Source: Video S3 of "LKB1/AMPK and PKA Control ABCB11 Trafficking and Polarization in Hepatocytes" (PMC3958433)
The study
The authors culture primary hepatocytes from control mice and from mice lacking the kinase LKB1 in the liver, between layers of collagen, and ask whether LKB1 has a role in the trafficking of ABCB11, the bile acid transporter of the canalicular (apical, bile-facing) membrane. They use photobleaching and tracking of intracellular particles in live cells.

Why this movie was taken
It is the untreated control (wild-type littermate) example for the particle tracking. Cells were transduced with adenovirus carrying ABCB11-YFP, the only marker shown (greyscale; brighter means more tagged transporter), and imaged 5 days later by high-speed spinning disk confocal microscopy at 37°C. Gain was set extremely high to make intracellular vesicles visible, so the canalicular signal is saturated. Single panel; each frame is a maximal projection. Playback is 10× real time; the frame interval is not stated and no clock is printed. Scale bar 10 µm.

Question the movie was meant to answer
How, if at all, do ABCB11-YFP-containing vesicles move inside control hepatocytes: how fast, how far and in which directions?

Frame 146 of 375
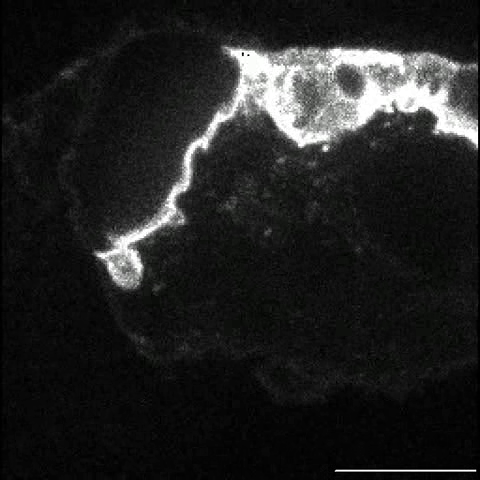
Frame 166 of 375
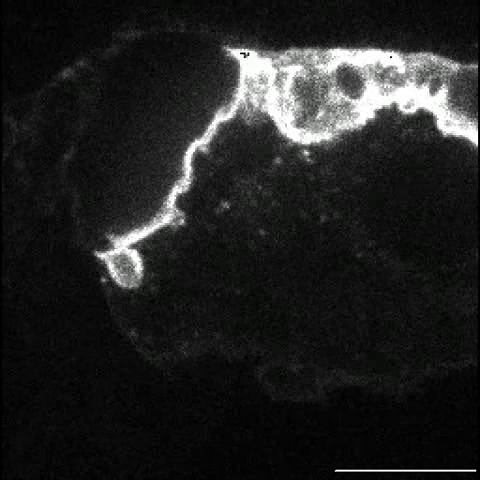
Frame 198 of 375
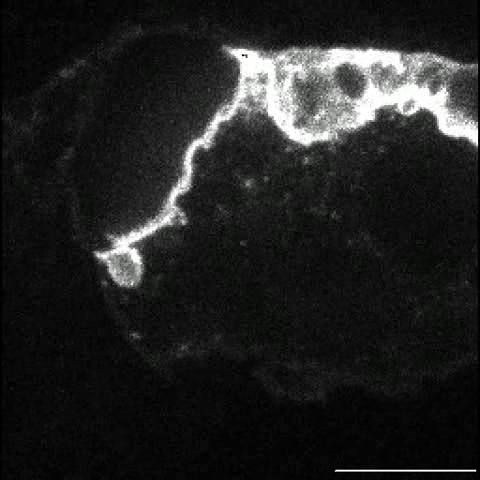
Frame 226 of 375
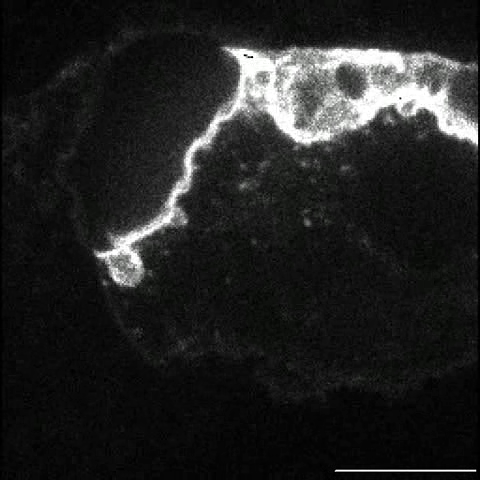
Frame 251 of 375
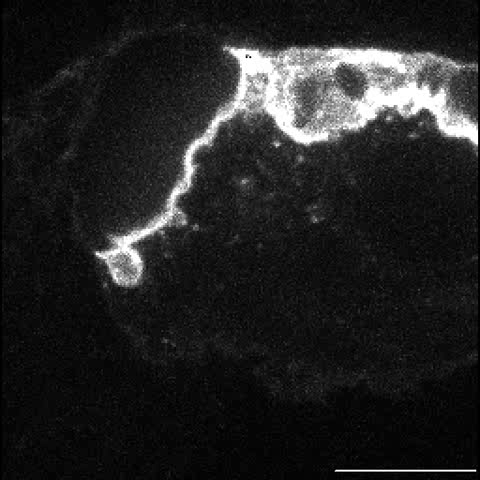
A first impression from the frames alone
A long-lived ABCB11-rich process pivots, beads and shortens at a vertex that was pulled to a point much earlier. Seen: the lumen edge is pointed at 139-146 and smooth at 161-171. It is drawn out again as a point at 276 and a spike at 278, an oblique process about 1 µm long at 289-310, a steeper one at 316, a bead on a thin or lost neck at 321 and 332, a process at 342, and a low bump at 346. The process lasts about 70 playback frames and changes angle about its base, unlike a vesicle budding once and leaving. Inference: the site may be a repeatedly loaded pulling point, with a motor or actin tugging a tubule that rarely completes scission. Beading would fit membrane tension or constriction by dynamin or BAR-domain proteins. A chance chain of vesicles abutting the membrane is less likely because of the repeated continuity.

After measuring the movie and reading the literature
A bright process on the bile-facing membrane
In a single event in one control liver cell, a small spike on the bile-facing membrane became a micrometre-long swinging, beaded process just as a bright transporter-carrying spot reached it, persisted for 24 imaged volumes, and then vanished in one step while a bright spot appeared about 1.2 micrometres along the membrane.

What cannot be settled comes first. This is one event in one control cell; 0 of 2 other movies repeated it (9 of 31 flagged sites inspected, S4 too dim for a fair test). No test here separates docking, fusion and outward tubulation.

Hepatocytes place the bile acid pump ABCB11 in the membrane lining the bile canaliculus. The first reader saw a process on that membrane and proposed a fixed point where a motor tugs membrane out of the lumen.

The process is real. The movie holds 150 distinct images in 375 frames. A wisp and spike appear at 271-281. From 286 to 343, in 24 of 24 distinct images, a process 0.65-1.36 um long stays rooted within 5 pixels while its tip swings. Without gap closing, one image, 331, shows the bead disconnected. The quiet-period average is 0.23 um, although a parked vesicle early in the movie gives 0.75 um, so length alone is not specific. The junction is bright at 288-316 and dim afterwards.

Two events alter the reading. At 283 a bright spot stands about 1.3 um from the spike, and by 288 it is at the tip; the site gains 6237, the largest of 149 steps and close to the spot's own 5894. Yet the signal dips at 291 and then climbs to 21537 by 316, so more material was probably added, and a dim spot already lay near the start position at 271-273. At 343-346 the process vanishes in one step, losing 11608, while the region to the left gains 9414. A bead then lingers about 1.2 um away. Against transfer, a nearby spot disappears in the same step, a faint bead had been there earlier, and another left gain of 7161 came without a matching loss. The early point lies 0.7-0.9 um from the later base, so a reused pulling point is not supported.

I favour carrier attachment at a spike, later detaching, at about 50%; sideways re-docking is weaker, about 40%. Outward tubulation (25%) and projection overlap (20%) remain open. Mechanism and molecules are untested, and no genotype claim follows.

The paper pools velocities and was not found to describe such structures. The nearest paper opened, PMC4582071, already states that ABCB11 carriers attach at canalicular sites. What is left as new is one detailed example. Unprojected slices with syntaxin 3, Rab11 and dynamin markers would decide.

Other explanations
1. Membrane pulled outward from the lumen, beading and then scission (first reader), about 25%. For: spike at 271-281 precedes the vesicle; near-saturated continuity at 288-316; signal climbs to 21537 at 316; bead on a thin neck; final detachment. Against: the largest single gain coincides with the vesicle; the early point is 0.7-0.9 um away. No test here excludes it.
2. Chance overlap or parked vesicles in maximum projection, about 20%. For: each frame is a projection; the junction is dim at 318-343 and open at 331; a vesicle parks beside this same edge early in the movie. Against: base within 5 px for 24 images while the tip swings; bright junction at 288-316.
3. Pressure-driven inward bleb (PMC9930133), about 4%. Against: narrow, beaded and swinging, not a round bleb.
4. Drift, compression or repeated frames, about 1%. Repeats inflate file-frame duration, but 24 distinct images remain; drift is about 1 px or less.

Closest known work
Nearest: PMC4582071 (opened), a review stating from WIF-B live imaging that ABCB11 and ABCB1 carriers travel on microtubules and attach only to sites on the canalicular membrane, with syntaxin 3 proposed as docking site. Same: ABCB11 carriers attaching at the canalicular membrane. Left as new: one example of a swinging, beaded attached process lasting 24 images, and a possible detachment and sideways re-docking.
PMC7924332 (opened): review of ABCB11 cycling and AP2/clathrin retrieval; no such structure in the passages read.
PMC9930133 (opened): inward blebs after fluid injection; different shape and cause.
PMC4637876 (opened): liposome-induced tubules in fibroblasts that extend, retract, break and fuse; similar dynamics, different membrane.
PMC3958433 (source, opened): not described.
The primary WIF-B imaging papers were not found by the search and not opened, so they could already show this.

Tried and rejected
Morphological opening to define the lumen failed by merging the process with the lumen; replaced by a fixed outline from 201-271. Length in 1-151 is contaminated by a parked vesicle. The automatic protrusion search gave mostly edge drift and noise, so it only chose sites to view. A travelling source for the vesicle was sought and not found. 'Same vertex' was tested and rejected. The earlier wording that vesicle fluorescence simply 'remains' at the site is withdrawn because of the dip at 291 and later rise.

